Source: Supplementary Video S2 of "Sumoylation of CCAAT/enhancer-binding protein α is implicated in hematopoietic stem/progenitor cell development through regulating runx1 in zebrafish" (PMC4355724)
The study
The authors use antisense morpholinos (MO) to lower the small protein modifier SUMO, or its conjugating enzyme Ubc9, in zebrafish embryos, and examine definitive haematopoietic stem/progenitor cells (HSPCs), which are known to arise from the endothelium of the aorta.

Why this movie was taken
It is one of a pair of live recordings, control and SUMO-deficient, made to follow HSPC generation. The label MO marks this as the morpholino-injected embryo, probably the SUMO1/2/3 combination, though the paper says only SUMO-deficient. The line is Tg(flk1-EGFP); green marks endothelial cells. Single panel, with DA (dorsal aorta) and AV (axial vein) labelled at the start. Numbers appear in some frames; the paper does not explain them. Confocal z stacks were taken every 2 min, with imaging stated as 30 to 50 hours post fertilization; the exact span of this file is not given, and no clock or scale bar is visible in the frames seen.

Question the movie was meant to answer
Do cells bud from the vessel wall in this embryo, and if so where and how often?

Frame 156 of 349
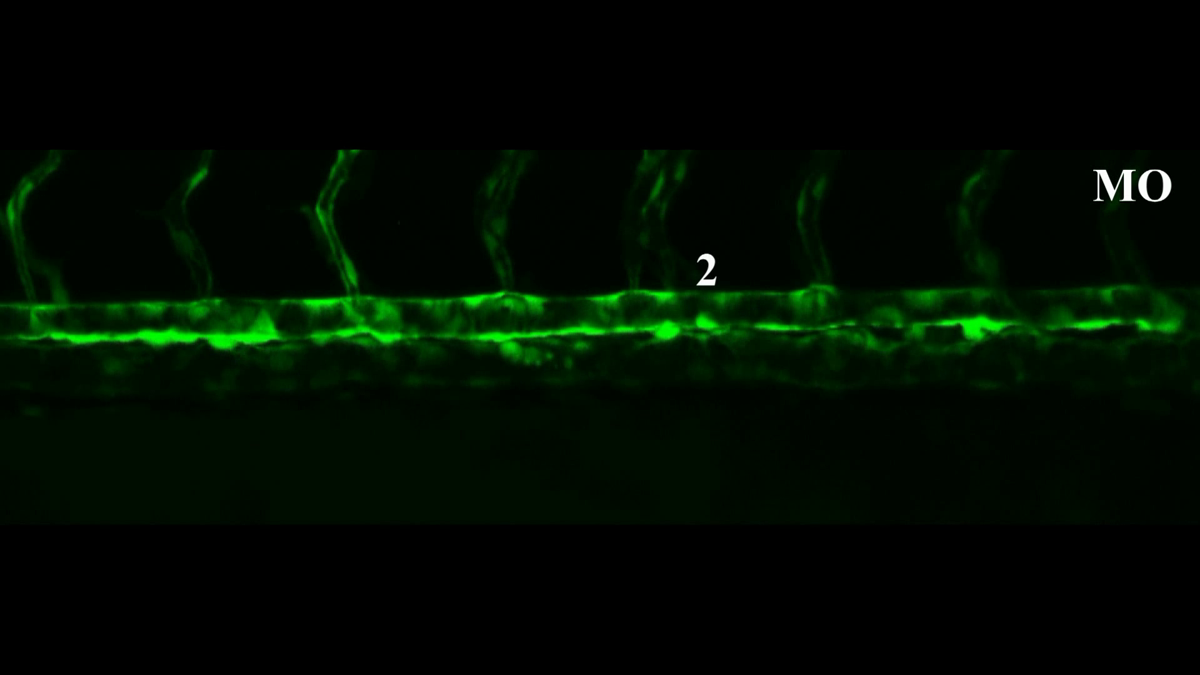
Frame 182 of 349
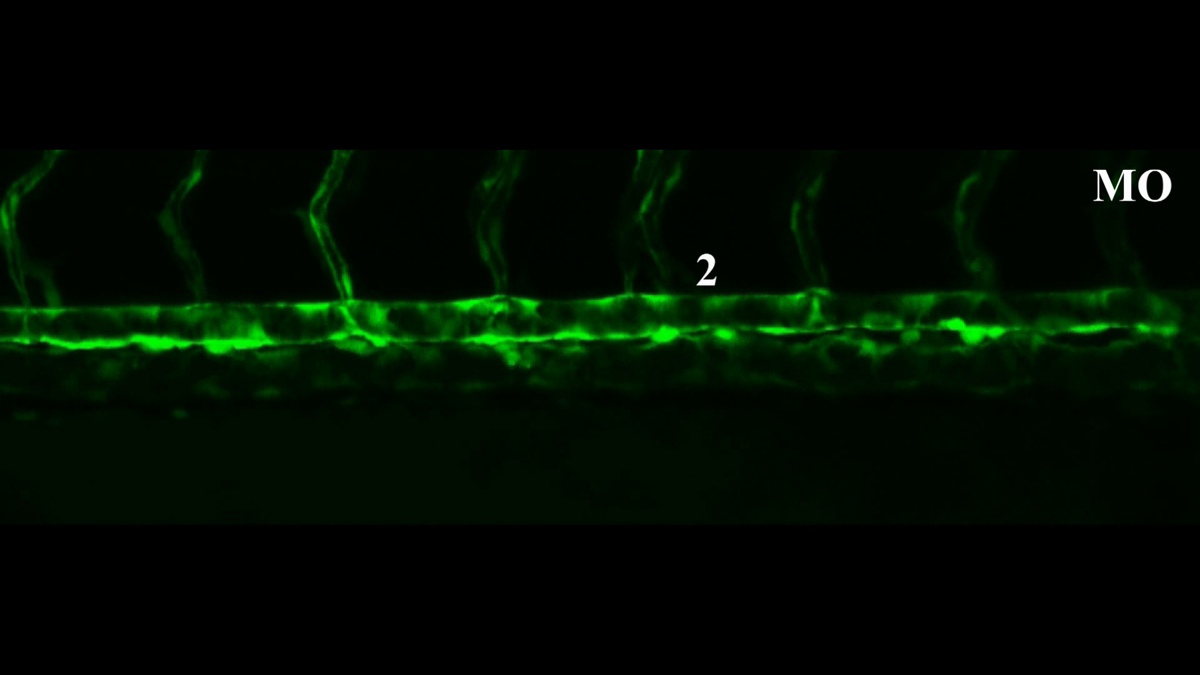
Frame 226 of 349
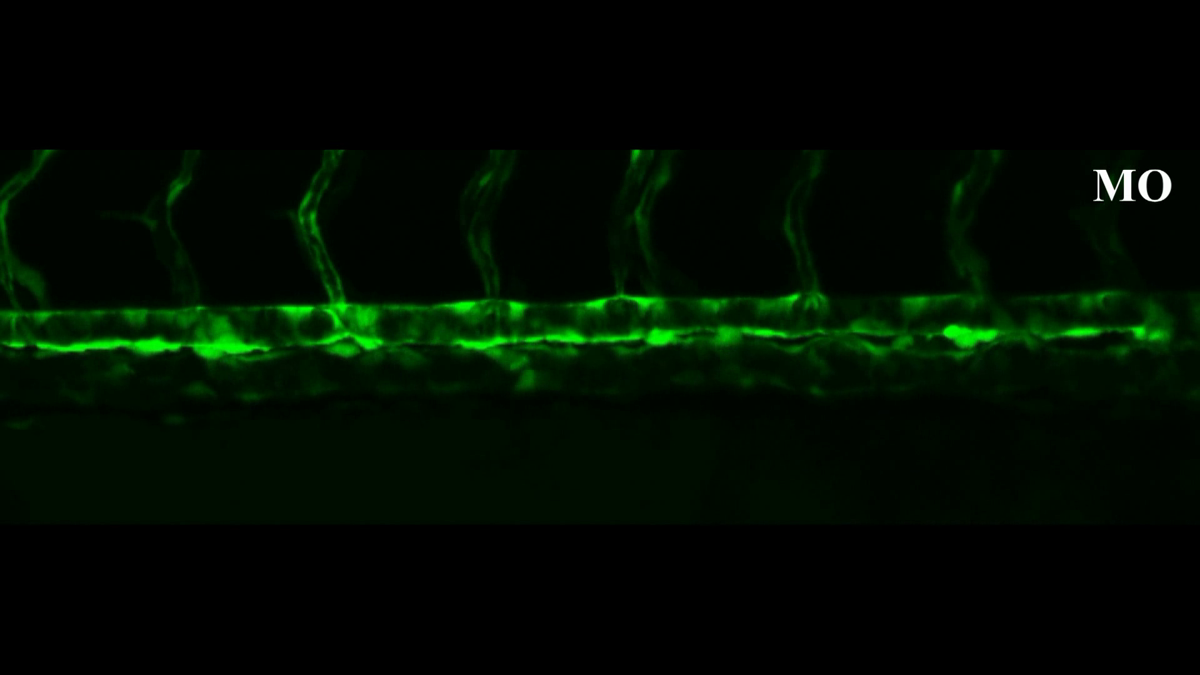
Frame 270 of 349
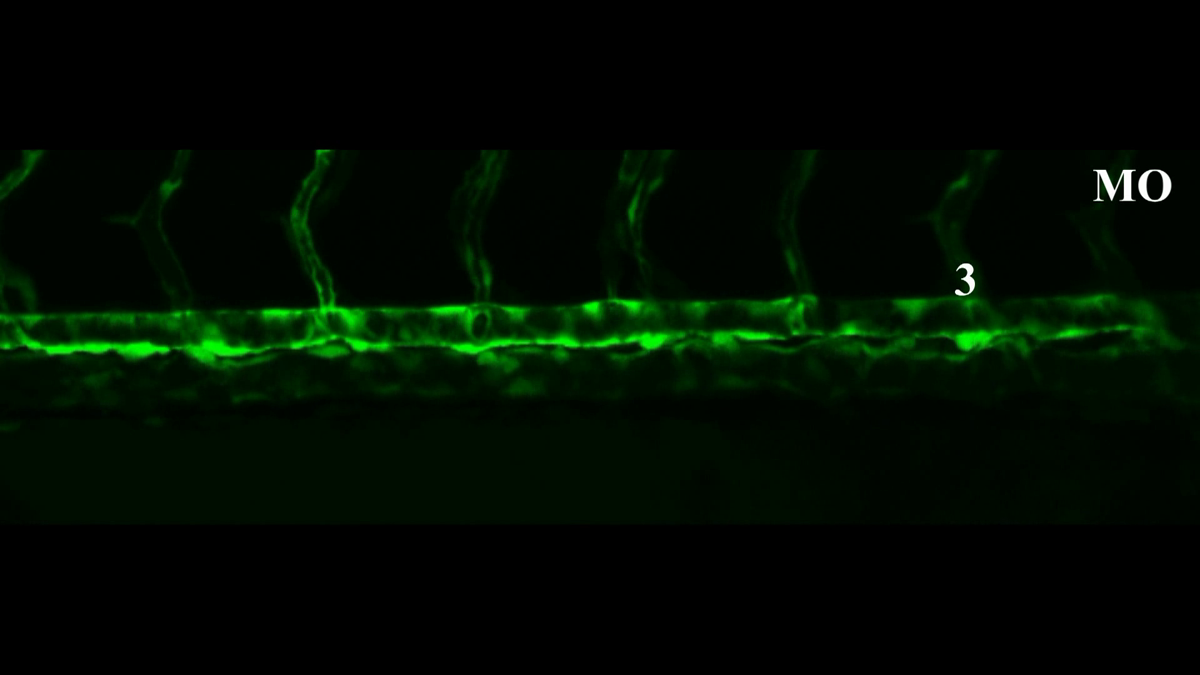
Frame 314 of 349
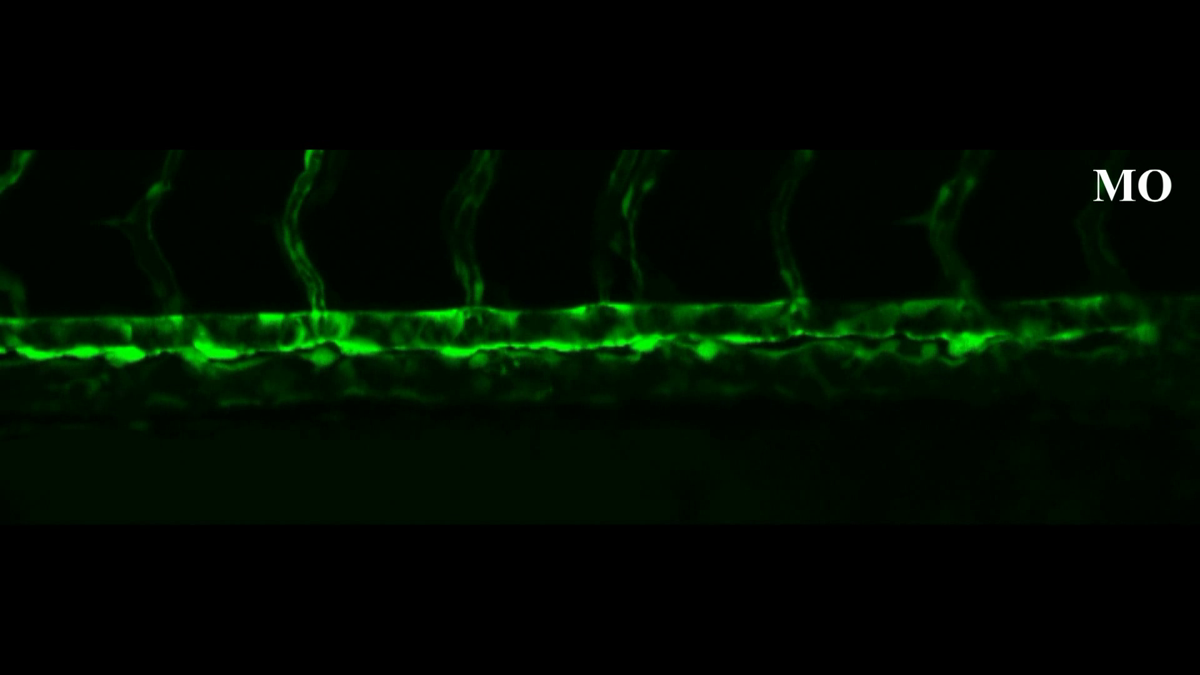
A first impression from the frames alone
A cell seems to cross the floor fast, return to floor level and sink out again. Seen: a small luminal cell passes through the floor in an hourglass shape at 158-162 and stays beneath it to about 222. It gives way to a broader, dimmer body at floor level by 226, and a round body sits below the floor again by about 298. Known: one normal zebrafish emergence type resembles migration through the endothelium (PMC11136496). Inference: if this is one cell, emergence was reversible, with crossing uncoupled from final release, and low SUMO could affect adhesion or release more than passage. Continuity across 222-226 is uncertain.

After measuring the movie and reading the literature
Emerged blood-forming cell shifts shape beneath the aorta
In one SUMO-depleted zebrafish embryo, one budding cell squeezes through the floor of the main artery, rounds up beneath it, then appears broader at floor level and later sits below again; this is most simply one cell moving after its exit, but a return into the vessel wall was neither shown nor ruled out.

Blood stem cells in zebrafish leave the aortic floor downwards, into the space above the vein. The first reader saw one cell cross, apparently return to floor level and sink again, and proposed reversible emergence under low SUMO. Two things cannot be tested here: whether it is one cell across 221-226, and whether SUMO matters. There is no depth, no cell-specific label, and only one such cell: 1 of 5 numbered sites in this movie, 0 of 9 control sites examined.

The positions are real. A body sits at this floor site from frame 20 and bulges into the lumen before crossing. At 157-164 its mass passes through the floor in about five distinct images, with lobes above and below. It lies beneath the floor until 221. At 221-226 it shifts about 12 px right, dims and rises to about 2 px below the floor line. It stays near floor level to about 290, descends at 288-294, and remains below at the last frame. Left and right neighbours and the roof do not jump, so drift or a splice is not the cause.

One cell is the simplest reading. Left and right signal exchange in the same images, with an intermediate position at 223 and a steady total, and the body enlarges as it dims. Several measurements go against it. The 8.6 px step is the largest in the track; about a quarter of the signal lost on the left does not reappear in the right patch; and the total fell over 164-221 and rose at 286-296. A departure without replacement would have shown, but an exchange of two similar cells would not.

Return into the wall is not shown. There is no clear luminal bulge, and a cell sliding sideways beneath a curved floor would overlap the floor line in side view; that geometry is inference. Control cell 5 is not a clean repeat, since its identity is also uncertain. Control cell 4 rounds up, appears to divide and lies flat at floor level afterwards, a reminder that rounding then flattening can have other causes.

The paper numbers this site 2 and reports only frequency. Nearest is Lancino 2018, which describes a transient foot and amoeboid migration once free beneath the aorta; a second emergence type and retention beneath the aorta are also known. What is left is one floor-level episode of uncertain identity. Ordinary movement of one emerged cell is most likely (about 0.6); true reversal about 0.05.

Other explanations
1. Two different cells before and after 221-226 (about 0.2). For: unique 8.6 px jump, broader dimmer body, unequal patch changes. Against: intermediate position at 223, steady box total. Not excluded.
2. The cell remains tethered and swings on a thin foot (about 0.15, overlapping the main explanation). For: it stays within about 20 px of its exit point to 349. Against: no connection seen at 200-221, though a thin one would be missed.
3. Division (about 0.1). Control cell 4 rounds at 238-245, splits into two lobes by 248 and its products lie flat at floor level from 255, so rounding then flattening at floor level can reflect division. Against here: no two lobes at 221-226, and rounding lasted over an hour.
4. True reinsertion in the floor, then a second exit (about 0.05). For: dy near 0.5 px, long floor-level phase. Against: no clear luminal bulge, about 12 px from the earlier position, projection can explain the height.
5. Unlabelled macrophage pushing the cell: untestable.
6. Drift or splice as sole cause: rejected, 3 of 3 neighbouring structures did not jump.
7. SUMO-specific release defect: untested.

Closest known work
Nearest: PMC6105311 (Lancino 2018; passages opened). Same: emergence under the aorta, oscillating contraction, a transient foot, amoeboid migration once free. Differs: normal embryos; no return to floor level in the passages read. Left as new: one instance, in one morphant, of a body at floor level for roughly 85 min after a crossing, of uncertain identity.
PMC11136496 (passages opened): a second emergence type reminiscent of trans-endothelial migration; an extruded cell may stay in contact with the floor, cells may divide during extrusion and resume, and newborn cells are retained beneath the aorta. Differs: polarity markers, no reversal in passages read.
PMC11986847 (passages opened): precursors can reside in the vascular niche below.
PMC9524573 (passages opened): macrophage contact, in caudal tissue; a lead only.
PMC8085226 (passages opened): extrusion mechanics; no reversal in passages read.
Searches for reversible or abortive emergence, and for sumoylation with live emergence, gave no matching title or opening.

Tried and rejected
Splice or duplicated frames: many duplicates exist but neighbours and roof do not jump. Drift: corrected on the roof and intersegmental vessels. Arrival of a circulating cell: a body is at the site from frame 20. A separate very bright luminal body at 47-57 vanishes by 59 and is not the tracked cell. My earlier statement that total signal is conserved to within 8% is narrowed: it holds only around 221-232. My earlier use of control cell 5 as a clean repeat is withdrawn. Wrong control crops (a check strips; the a check crop for event 4) were replaced by checks. An unstable left floor estimate was not used.

